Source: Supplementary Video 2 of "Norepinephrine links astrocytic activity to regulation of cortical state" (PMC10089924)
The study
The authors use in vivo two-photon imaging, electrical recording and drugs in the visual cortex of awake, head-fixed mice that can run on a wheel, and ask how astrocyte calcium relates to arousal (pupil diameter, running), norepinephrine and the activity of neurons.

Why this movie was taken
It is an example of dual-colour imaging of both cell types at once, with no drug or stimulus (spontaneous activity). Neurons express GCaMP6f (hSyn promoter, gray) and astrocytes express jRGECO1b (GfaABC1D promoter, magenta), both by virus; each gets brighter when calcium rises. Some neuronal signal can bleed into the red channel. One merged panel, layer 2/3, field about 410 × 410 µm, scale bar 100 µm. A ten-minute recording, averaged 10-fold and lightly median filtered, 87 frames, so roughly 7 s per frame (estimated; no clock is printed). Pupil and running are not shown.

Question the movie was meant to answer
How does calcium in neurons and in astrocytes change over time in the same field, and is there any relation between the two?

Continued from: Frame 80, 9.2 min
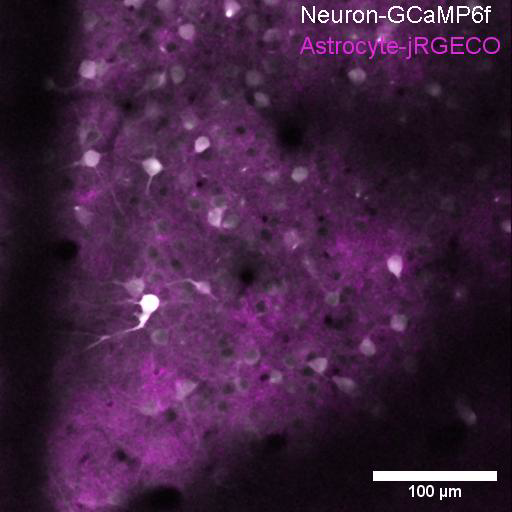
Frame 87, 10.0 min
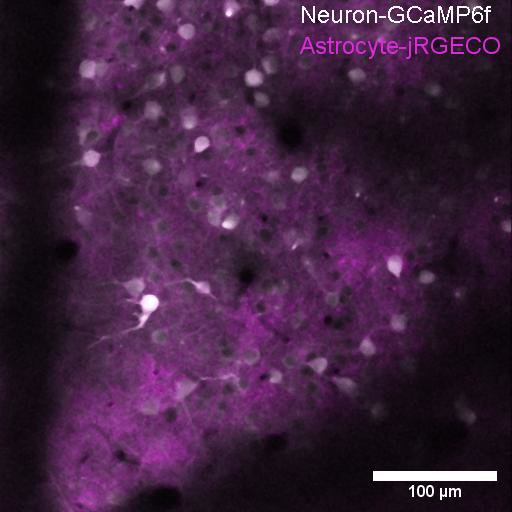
The astrocyte network ends near its ordinary level, with brief local releases still occurring in it. The gentle climb levels off around 9.3–9.4 min and the mesh slips back by about 5% by 10.0, so nothing here repeats the shared rise of 6.6–7.4 min. Two small jRGECO1b spots, at the lower-right margin and far right, are clear at 9.4 min and fading by 9.5. The left-edge patch wanes, and an elongated patch beside a dark vessel-like strip at upper left appears from 9.7, peaks at 9.8, then weakens over two frames. Its neighbouring neurons barely change, so local firing does not readily explain it.

Neurons still hand activity over faster: the upper-left cell falls abruptly at 9.4, the round cell peaks at 9.8 with an upper-right cell, and two upper cells peak at 9.9, one with its dendrites filled. The round cell's peak has only a weak match in the left central-cluster cell, weakening the shared input I proposed. Faint astrocyte specks strengthen near the upper cells at 10.0, a possible but untested local link. Overall, astrocytes show two modes here, scattered local release and a rare network-wide rise, and neither follows individual firing in any simple way. Without pupil or running data, norepinephrine remains only a plausible driver of the network mode.

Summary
Neurons and astrocytes share this tissue but use calcium on different timescales. In neurons, firing opens voltage-gated channels, so GCaMP6f follows activity. Neurons fired in staggered episodes throughout: the central-cluster cell peaked repeatedly, an upper-right cell lit up with its process at 2.1 min, and the round cell below the upper vessel rose at 5.5–5.9 and again several times later. Astrocytes worked in two modes. Most of the time they released calcium at single sites for tens of seconds, often a compact spot that dispersed into haze; several sites started almost together at 1.4 min, one upper site recurred between 3.8 and 5.4, and strong patches grew around 7.4 and 8.3. Against this, one network-wide rise began at 6.6 min, peaked at 6.9–7.0 about 30% above its prior level in nearly all of the tissue, was largely over by 7.4, undershot by almost 10% at 8.0–8.1 and recovered. The recording also opened at a comparably high level, with many of the same sites and vessel rims bright, that fell within about half a minute and was followed by a similar low phase, probably the tail of an earlier such event. Endfeet took part in both. The brain shifted as the 6.6 rise began, but a similar shift at 0.3 min lifted nothing, so focus does not explain it; the mouse may have moved. Norepinephrine is plausible but unmeasured.

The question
The movie answers this partly. Individual neurons switch on and off within one or a few frames, while astrocytes show local events lasting tens of seconds and rare field-wide transients roughly 30 s wide at half height. No simple relation links them cell by cell: the 7.1–7.8 patch grew beside a steady neuron and the 4.2 spot returned without its neighbour brightening, whereas the 3.4 patch did accompany a neuronal rise. Across the population, the field-wide rise came with an ordinary number of active neurons and GCaMP6f within a few per cent, and the busiest neuronal moments (3.3 and 4.3 min) brought no astrocyte surge. A weak positive covariation of the two field averages is present, but drift, depth and bleed-through could produce it. This fits an outside drive on astrocytes better than local firing: in other mice, astrocyte calcium lags running and neuronal activity by seconds (PMC10278990), and astroglial α1A receptors are required for vigilance-dependent activation (PMC7710743). With one complete event, 7 s frames and no pupil or running data, the driver cannot be identified here.

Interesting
1. Endfeet around at least four separated vessels rose about two-fold or more with the field-wide event, some peaking earlier than others, and were bright at the start too. Fairly sure, since the most displaced frame left two of them unchanged. Whether this alters vessel tone could be tested with vessel-diameter imaging and α1 blockade.

2. Astrocyte calcium undershot after both high states. Stores may be depleted, or IP3 receptors inactivated, as proposed for the refractory period after running (PMC10278990). The dip is clear, the mechanism a guess. Paired arousal stimuli, with slowed SERCA, would test it.

3. Some astrocyte sites repeat (the upper spot at 4.0 and 4.5–5.4 min; the soma up and left of the bright right-hand neuron at 1.4 and 8.8). They could be excitable hot spots limited by store refilling. Low confidence: repeats are few. Longer recordings could compare recurrence with shuffled event locations.

4. One dendrite-filled neuron stays intense for ten minutes, while the lower-right neuron, equally bright at first, is dim within 15–20 s but brightens again about two-fold at 5.0 and briefly at other times. The first may overexpress indicator or fire persistently; the second probably fires in rare strong episodes, with some focus change. Targeted recording, isosbestic-wavelength imaging and interneuron markers would help.

